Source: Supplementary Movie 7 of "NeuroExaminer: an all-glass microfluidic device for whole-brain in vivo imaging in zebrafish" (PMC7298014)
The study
The authors build a glass microfluidic chip that holds a living zebrafish larva without agarose, in an open and a closed version, and test whether brain activity can be imaged in it by light-sheet microscopy.

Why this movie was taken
It is the single-plane recording used to measure calcium signals in individual neurons in the closed chip. The fish is a 6-day-old Tg(elavl3:H2B-GCaMP6s) larva in the transparent crystal background, briefly treated with mivacurium chloride before loading; no stimulus is described. Neurons carry a nuclear calcium sensor (grey, brighter when calcium rises). The plane is z-plane 8 (70 µm) of a 21-plane stack. Arrows mark one analysed cell each in the telencephalon (cyan), habenula (green), optic tectum (magenta), cerebellum (orange) and hind brain (yellow); the insets at upper right magnify these cells, circled in the same colours. 30 frames, 3.48 s apart, about 101 s; clock in seconds. Scale bars 100 µm (main) and 10 µm (insets).

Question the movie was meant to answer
Can calcium signals of individual neurons be followed over time in different brain regions of a larva held in the closed chip, and how do they behave?

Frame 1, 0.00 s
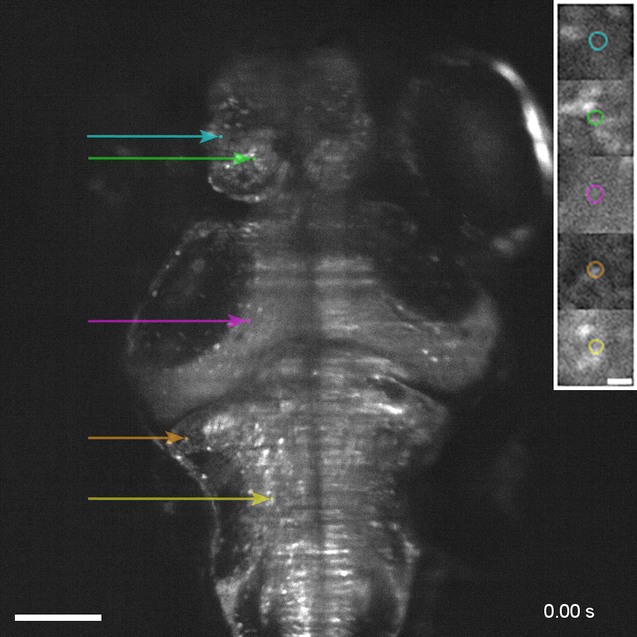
The brain of a living 6-day-old zebrafish larva lies nose-up here, from paired telencephalon and habenulae through the optic tectum to cerebellum and hindbrain. Its neurons carry GCaMP6s fused to histone H2B, so the sensor sits in the nucleus. When a neuron fires, calcium enters through voltage-gated channels and spreads into the nucleus; the signal then decays with a time constant of about 3.5-4.1 s in other larvae [PMC8154985]. Bursts should therefore be visible at 3.48 s sampling, but single spikes and their order will not. Mivacurium blocks nicotinic receptors at the muscle endplate, quieting movement while central circuits can keep firing. With no stimulus described, the test is whether spontaneous activity can be followed cell by cell.

At this moment, nuclei are bright on both sides of the caudal hindbrain midline, in the left anterior hindbrain near the cerebellum and in the habenula, while the densely packed tectal cell layer is dim and even beside its dark, nucleus-poor neuropil. The marked telencephalic and tectal cells barely stand out from their surroundings; the cerebellar cell is brighter than its background, and the habenular and hindbrain cells have brighter neighbours. One frame cannot separate high calcium from strong sensor expression, and crosswise light-sheet stripes add unevenness in the hindbrain. The hindbrain may already be active, so this frame cannot serve as a resting baseline.

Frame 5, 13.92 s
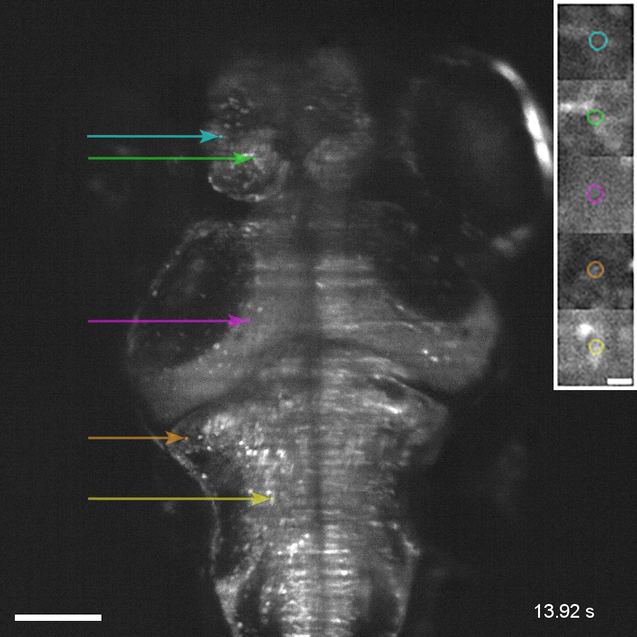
Hindbrain neurons are probably firing in a sustained bilateral burst that was already under way when the recording began. Nuclei on both sides of the caudal midline and near the right cerebellum are brightest at 3.48 s and stay close to that level through 13.92 s. Decaying calcium alone would not hold such a plateau, so spiking probably continues. Within it, different cells take their turn: a crosswise group in the left anterior hindbrain beside the cerebellum brightens from 3.48 to 10.44 s, and an oblique caudal group near the midline climbs until about 10.44 s, while other anterior nuclei dim. Shared input or recurrent connections could recruit both groups, but 3.48 s sampling cannot show which drives the other.

The marked cells behave individually. The cerebellar cell brightens briefly at 3.48 s, then loses contrast while a neighbour stays brighter. The hindbrain cell also brightens at 3.48 s, falls back and rises again with its neighbour by 13.92 s. Several habenular nuclei dim, and the tectal cell shows no clear transient. The brain stays in register throughout, so these exchanges more likely reflect different neurons firing than a moving head.

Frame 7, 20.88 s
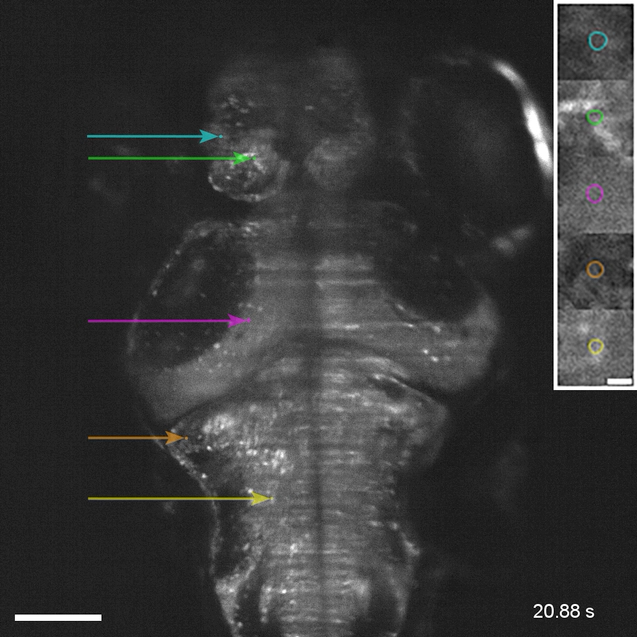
The opening hindbrain burst is probably ending, as spiking slows and calcium is cleared from the nuclei. The caudal midline nuclei begin to fade at 17.40 s and have lost most of their brightness by 20.88 s. About 40% of the midline signal left above its quiet level survives this last interval, close to what the decay of H2B-GCaMP6s reported in other larvae (3.5-4.1 s [PMC8154985]) would leave after 3.48 s. The marked hindbrain cell reaches a peak at 17.40 s and then falls with its bright neighbour; the marked cell's drop is steeper than this decay predicts, so its size is less certain.

Other neurons brighten as the burst fades, so the light has not simply dropped: habenular nuclei around the marked cell, lateral patches on both sides of the caudal hindbrain, some telencephalic nuclei and a medial cluster in the left anterior hindbrain. These cells may be released from inhibition, or receive different drive, when the burst stops. The brain's outline and its inactive landmarks do not jump, which weakens a depth shift as the explanation. The marked telencephalic and tectal cells show no clear transient.

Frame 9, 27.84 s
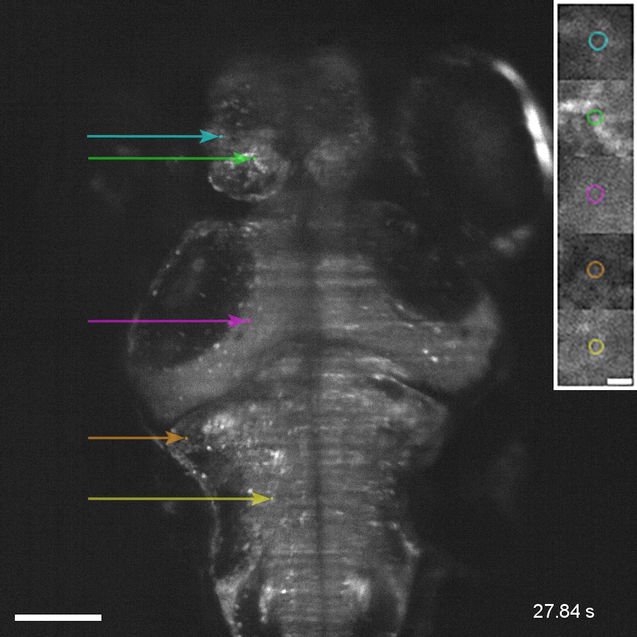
The hindbrain probably passes from its burst into a quieter state in which a different set of neurons is active. The caudal midline nuclei and much of the left anterior hindbrain continue to fade at 24.36 and 27.84 s, as calcium clearance and sensor unbinding should produce once spiking slows.

The compact medial cluster left in the anterior hindbrain is not a remnant of the fading patch: its nuclei brighten further over these frames. Lateral patches on both sides of the caudal hindbrain also stay raised, as do habenular nuclei, some lateral telencephalic nuclei and two nuclei in the right tectal layer. Some of these cells may be suppressed during the burst, though nothing here measures inhibition. Because some groups rise while others fall, bleaching or a general loss of light is unlikely to explain the decline. None of the five marked cells shows a clear transient.

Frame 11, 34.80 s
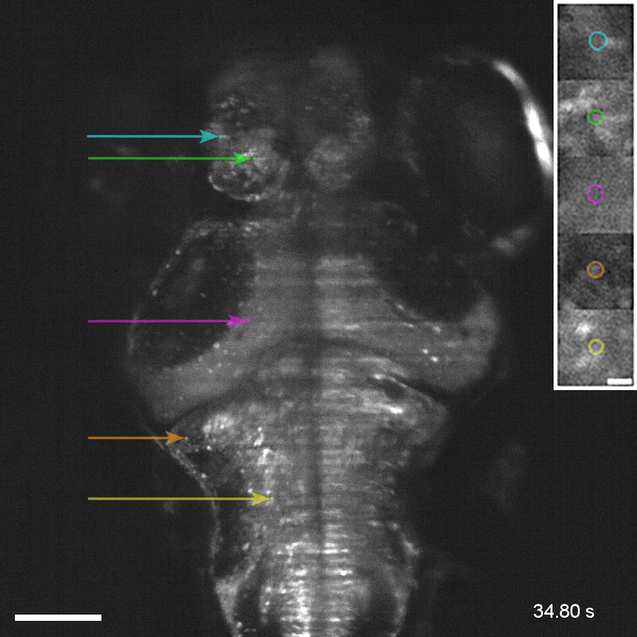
Hindbrain neurons probably fire a second broad, bilateral burst. At 31.32 s little has changed beyond a neighbour of the marked hindbrain cell brightening and the marked cell rising slightly. By 34.80 s nuclei on both sides of the caudal midline, the left anterior hindbrain row and a patch near the right cerebellum all brighten. Such a jump within one interval fits near-synchronous calcium entry, perhaps from shared drive to locomotor circuits on both sides. The authors' recording of this larva at all depths shows the same jump through much of the hindbrain's thickness at once, so nuclei moving into one plane cannot explain it.

The medial cluster, the lateral caudal patches and habenular nuclei around the marked cell dim in the same step, keeping roughly a third to a half of their raised signal, as decaying calcium would. These neurons probably stop firing as the burst starts. The left tectum is essentially unchanged and only a medial strip on the right brightens a little, so the whole brain is not better lit. The marked cerebellar cell brightens modestly; the marked hindbrain cell does not join, and the tectal cell stays flat.

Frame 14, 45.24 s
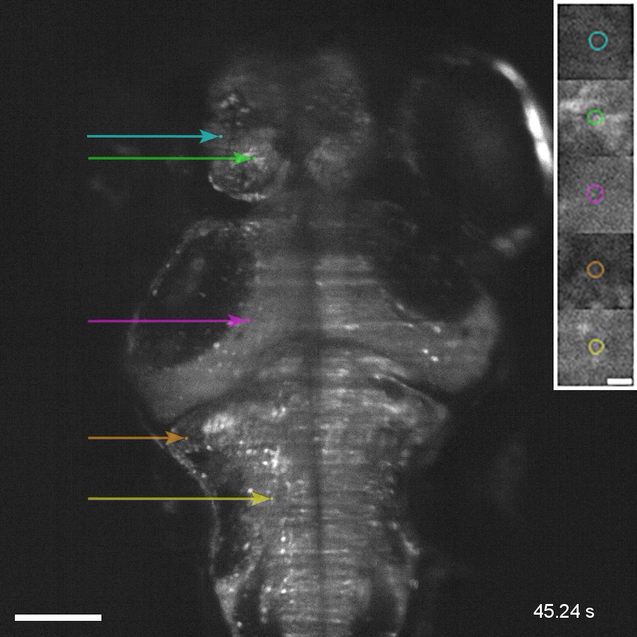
The caudal hindbrain neurons are probably settling after their second bilateral burst, as calcium is cleared and spiking slows. Nuclei on both sides of the midline are brightest at 38.28 s, dim at 41.76 s and are much closer to background by 45.24 s. The patch near the right cerebellum also fades in steps.

A few nuclei on the left, beside the midline, do the opposite: they brighten at 41.76 s and are still bright at 45.24 s, so they are late recruits rather than cells left over from the burst. The nucleus beside the marked hindbrain cell peaks at 38.28 s, one frame after the midline group jumps, and fades by 45.24 s while another nucleus close by stays bright. Such differences between close neighbours fit individual firing.

In the left anterior hindbrain a bright row gives way to a crosswise row, then to a compact medial cluster that brightens as the burst fades, as after the opening burst. This points to ordered recruitment of different neurons. The marked cerebellar cell fades back toward background after its modest rise, the habenular cell brightens slightly, and the tectum stays near its earlier level.

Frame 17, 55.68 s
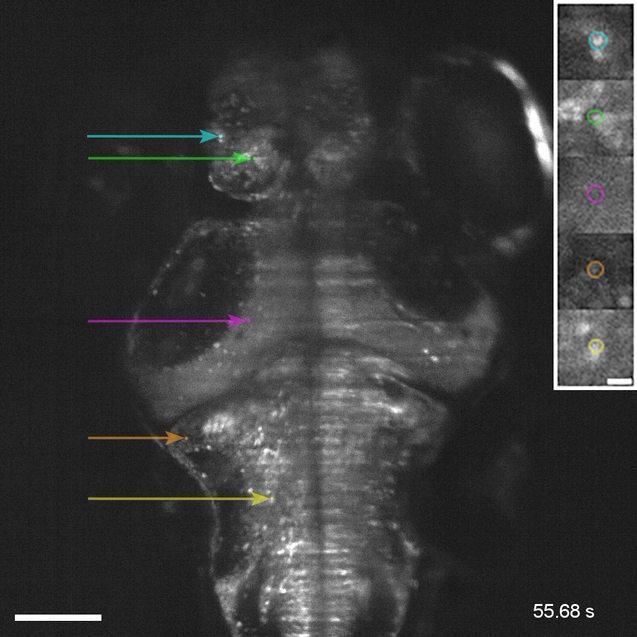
Hindbrain neurons probably fire a third broad, bilateral burst, about 21 s after the one at 34.80 s. Through 52.20 s the hindbrain stays fairly quiet, apart from a compact left anterior cluster, lateral caudal patches and the marked habenular cell, which brighten. By 55.68 s nuclei on both sides of the caudal midline and the patch near the right cerebellum brighten together again. This recurrence suggests a circuit that is recruited repeatedly, perhaps during attempted swims, though no motor output is recorded.

The marked telencephalic cell stands out for the first time, rising from background within one interval, and the marked hindbrain cell and its neighbour also brighten. All three are candidate calcium transients. The habenular cell dims, other telencephalic nuclei fade, and the left anterior cluster and lateral caudal patches lose signal, as they did when the second burst began. Since the same groups trade places each time, two sets of neurons probably alternate, one active in bursts and one between them. The marked tectal cell stays flat and the cerebellar cell shows no clear transient.

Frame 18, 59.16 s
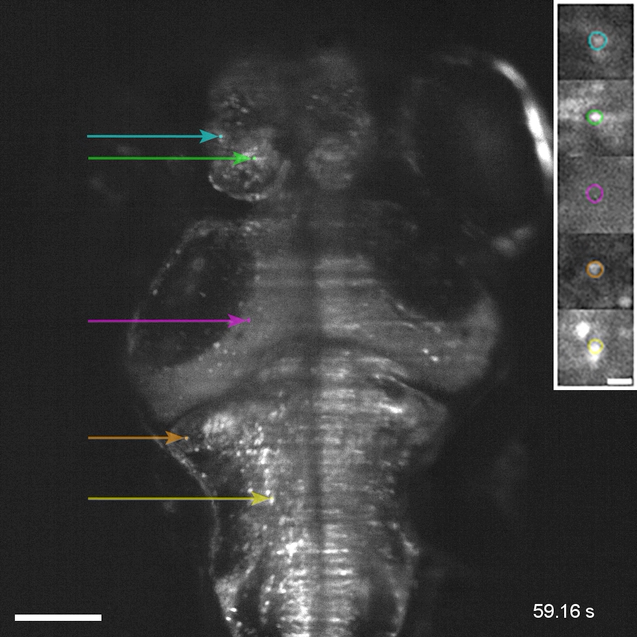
Hindbrain neurons probably remain active through a second frame of the third burst. The caudal midline nuclei brighten further and the patch near the right cerebellum stays bright, so calcium is still raised. The marked hindbrain cell and its neighbour brighten strongly, a second consecutive rise that fits calcium building up in their nuclei during continued spiking, and nuclei along the left anterior hindbrain and in its left lateral caudal part also brighten.

The telencephalic cell keeps about two thirds of its new signal, which is compatible with calcium decay after a burst of spikes that ended near 55.68 s. The marked habenular cell, dimmed one frame earlier, rises to its brightest so far, so it can fire while the hindbrain burst continues and is not simply opposed to it. The marked cerebellar cell shows its clearest rise, about twice its level before the burst. The marked tectal cell stays flat. Inactive landmarks show no matching change in focus, so these look like events in separate cells.

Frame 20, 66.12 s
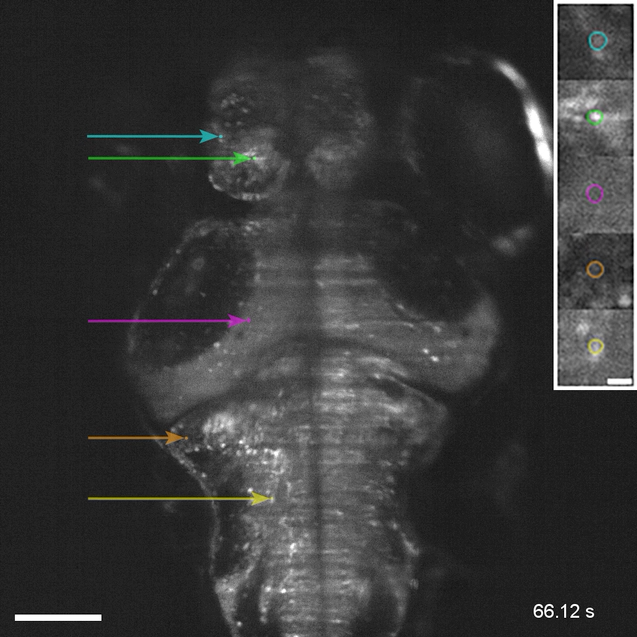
The hindbrain neurons are probably coming down from their third burst, as spiking slows and calcium is cleared from the nuclei. The caudal midline groups dim at 62.64 s and, with the patch near the right cerebellum, again by 66.12 s, the same stepwise decline that followed the earlier bursts.

The marked hindbrain cell now completes its clearest transient so far: it rose over two intervals to 59.16 s and falls over the next two. Its neighbour fades with it and, as in the second burst, peaked one frame after the midline group jumped. The marked cerebellar cell returns to background over the same two intervals while a neighbouring nucleus stays bright, which supports a cell-specific signal. The telencephalic cell has also faded over several frames, completing a plausible transient.

In the left anterior hindbrain, the bright row again gives way to a crosswise row and medial cluster. Repetition in the same order makes ordered recruitment the likelier reading, with different neurons active as the burst wanes. The habenular cell dims slightly but stays bright, and the tectal cell is flat.

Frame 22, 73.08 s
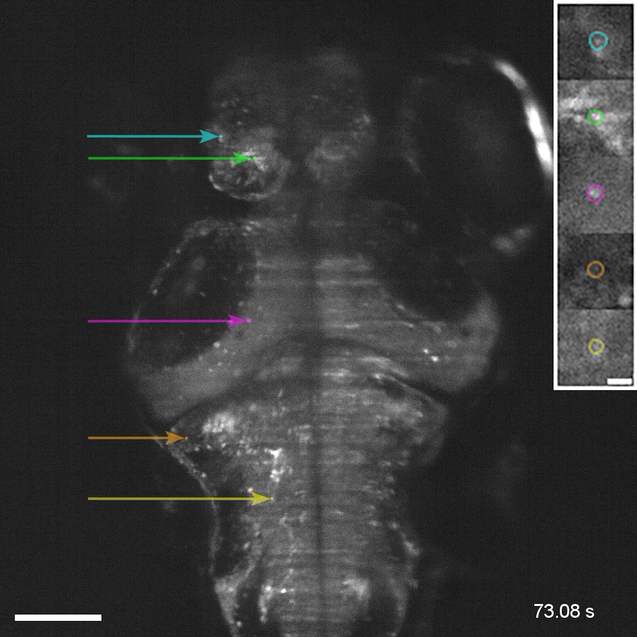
A tectal neuron probably fires while the hindbrain quiets. The marked tectal cell is flat through 69.60 s, then its nucleus brightens within one interval against an unchanged surround. A spike burst that briefly opens voltage-gated calcium channels would do this, with one cell active among neighbours that stay silent. A depth shift is less likely because nearby tectum looks the same, but one frame cannot show the decay.

The marked hindbrain cell and its neighbour sink toward background by 73.08 s, completing the return from the third burst, and the caudal midline nuclei fade with them. In the left anterior hindbrain the crosswise row dims while the medial cluster stays bright, and a right lateral caudal patch strengthens, repeating the pattern between bursts. The habenular cell drops at 69.60 s and recovers partly by 73.08 s, as nuclei just behind it brighten; this probably reflects different neurons firing. The marked telencephalic and cerebellar cells stay faint.

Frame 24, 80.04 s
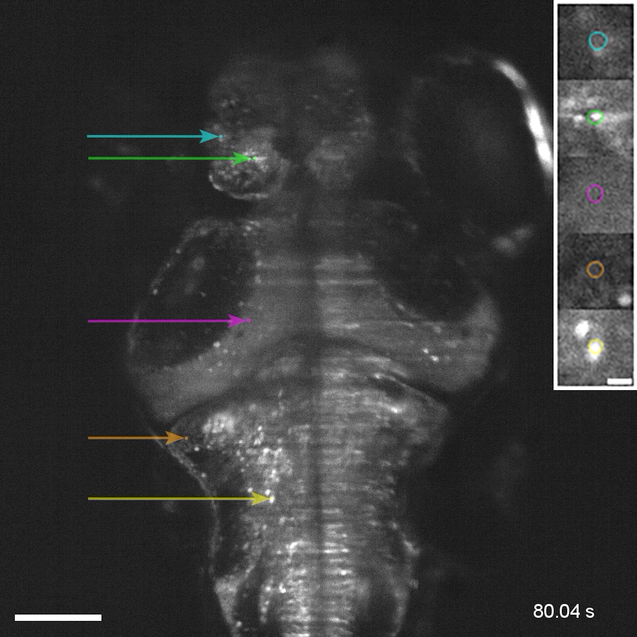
Hindbrain neurons probably fire a fourth broad, bilateral burst, about 24 s after the third. At 76.56 s most of the hindbrain is unchanged, but by 80.04 s nuclei on both sides of the caudal midline and the patch near the right cerebellum brighten together. Return of the same groups, now after 21 and 24 s, strengthens the case for a circuit that is repeatedly recruited.

The marked hindbrain cell and its neighbour brighten faintly at 76.56 s, before the midline jump, then sharply at 80.04 s, when the marked cell reaches the top of the display range. That early rise suggests they can be recruited slightly ahead of the midline group. Lateral caudal patches and the left anterior medial cluster dim as in earlier bursts, in keeping with a population active mainly between bursts. The habenular cell also brightens, though it dimmed when the two previous bursts began.

The marked tectal cell keeps about 40% of its rise at 76.56 s and is back at background by 80.04 s. This is close to the sensor's reported decay, so a brief spike burst explains it well. The marked telencephalic and cerebellar cells stay faint.

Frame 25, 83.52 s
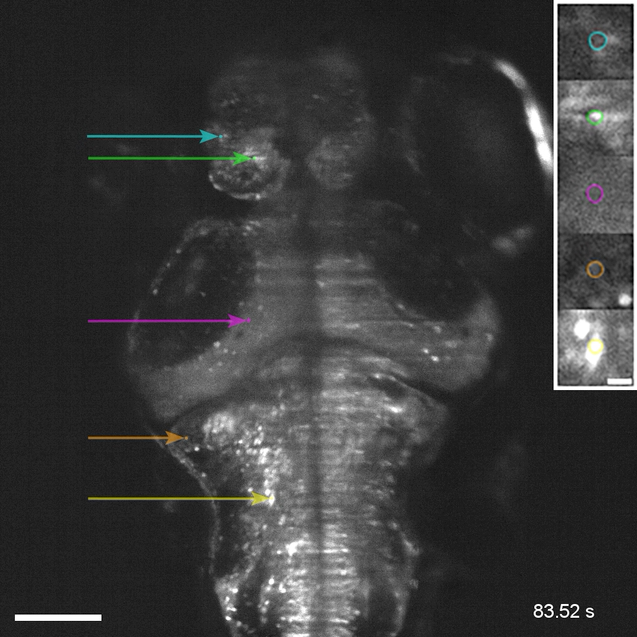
The hindbrain neurons probably stay active into a second frame of the fourth burst, with calcium still building in some nuclei. The caudal midline nuclei and the patch near the right cerebellum brighten further, as the midline did one frame into the third burst. Signal around the marked hindbrain cell and its neighbour spreads and strengthens, and the bright area just behind the marked cell merges with it. The marked cell's core is at the top of the display range, so its own further rise cannot be measured, but the growing signal around it fits spiking that delivers calcium faster than it is cleared.

The left anterior hindbrain again forms a bright row leading back to the marked cell, and lateral nuclei return in the left caudal hindbrain. Both repeat the 59.16 s pattern, so the same cells are probably recruited at the same stage of each burst. Two or so nuclei at the right tectal edge become slightly clearer.

The marked habenular cell stays bright as its neighbours dim. The marked cerebellar cell rises only slightly, far less than in the third burst, so a neuron need not join every burst equally. The telencephalic and tectal cells remain faint.

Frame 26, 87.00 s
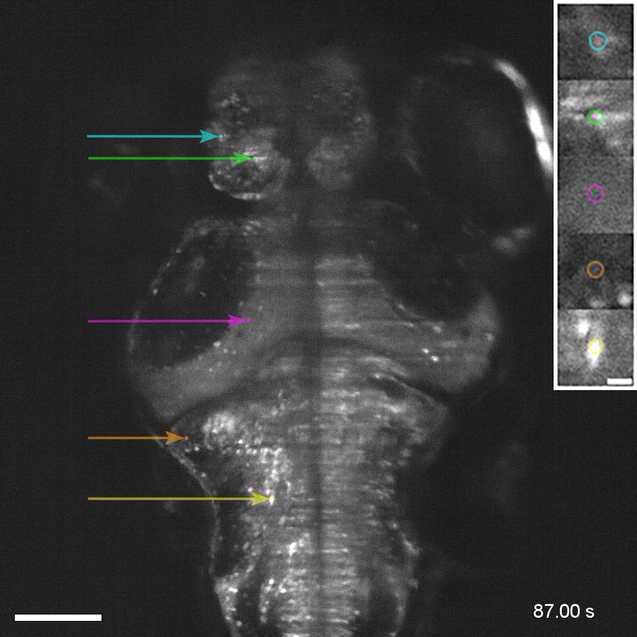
The hindbrain neurons probably begin to come down from the fourth burst, as spiking slows and calcium clearance overtakes entry. Nuclei on both sides of the caudal midline and the patch near the right cerebellum lose part of their brightness but stay above their quiet level, two intervals after the jump, just when the third burst began to fade.

The marked hindbrain cell still fills the top of the display range, so its true peak is hidden, but the bright area around it shrinks and its neighbour dims. The neighbour again peaked one frame after the midline jump, as in the second and third bursts. Calcium accumulating and lingering in the nucleus would give this delay; later recruitment is also possible.

In the left anterior hindbrain the crosswise row returns, again as a burst wanes, which supports an ordered sequence of active cells. Left telencephalic nuclei brighten and the marked telencephalic cell rises modestly, while a nucleus appears beside the marked cerebellar cell. The habenular cell dims while nearby signal strengthens, so its change is ambiguous. The cerebellar and tectal cells stay faint.

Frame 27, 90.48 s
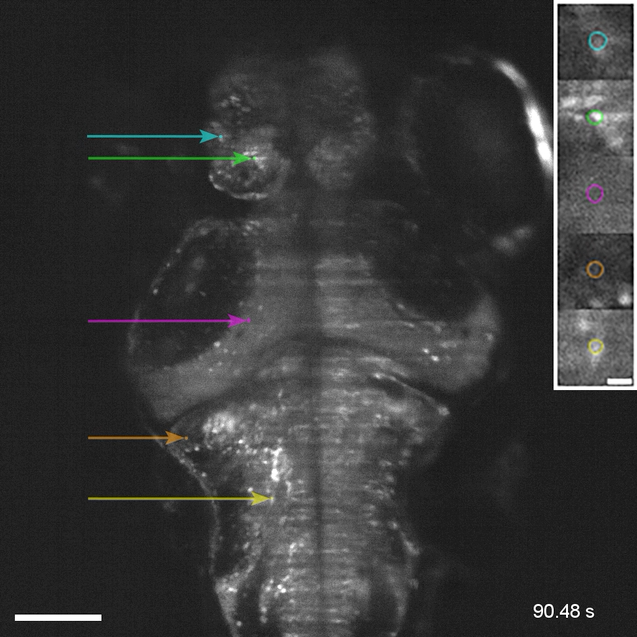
The hindbrain neurons probably continue down from the fourth burst, as calcium is cleared faster than it enters. The caudal midline nuclei dim for a second interval, leaving a few bright cells on the left, and the patch near the right cerebellum fades too. Every burst so far has declined over several frames, which favours calcium over a jolt.

The marked hindbrain cell loses more than half of its signal in this interval, and its neighbour fades with it. This is near what the sensor's decay would leave after 3.48 s, so clearance can explain it; because the cell was at the display limit before, its exact rate is unknown. A bright spot appears at the right cerebellum's lateral tip while the tissue edge beside it stays in place, so this is a local event of uncertain origin.

In the left anterior hindbrain the crosswise row again gives way to the medial cluster, the third time this order is seen in full. The marked habenular cell brightens; the telencephalic cell fades again, and the tectal and cerebellar cells stay faint.

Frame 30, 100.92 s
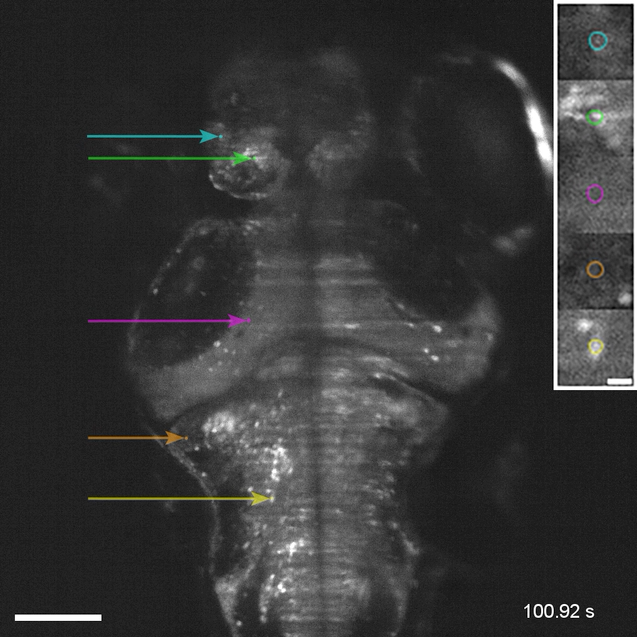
Some hindbrain neurons become active again as the recording ends, about 21 s after the fourth burst began, but a broad burst has not yet developed. Nuclei on the left of the caudal midline, including the oblique group, start to brighten at 97.44 s and strengthen by 100.92 s, while the right side stays at its quiet level. The marked hindbrain cell edges up at 97.44 s and then rises clearly with its neighbour, as calcium entry during renewed spiking would produce. In the fourth burst these two cells also brightened before the midline jump, so this may be the lead-in to another burst. The left medial anterior cluster loses some signal and the left anterior hindbrain becomes more scattered.

The spot at the right cerebellar tip has faded and the marked habenular cell has dimmed; the tectal and cerebellar cells stay faint, and the telencephalic cell does not recover its earlier brightness.

Single nuclei can therefore be followed in the closed chip. Repeated bilateral hindbrain bursts are the best-supported result, and the shorter transients in single cells mostly fade at a rate that nuclear calcium can explain.

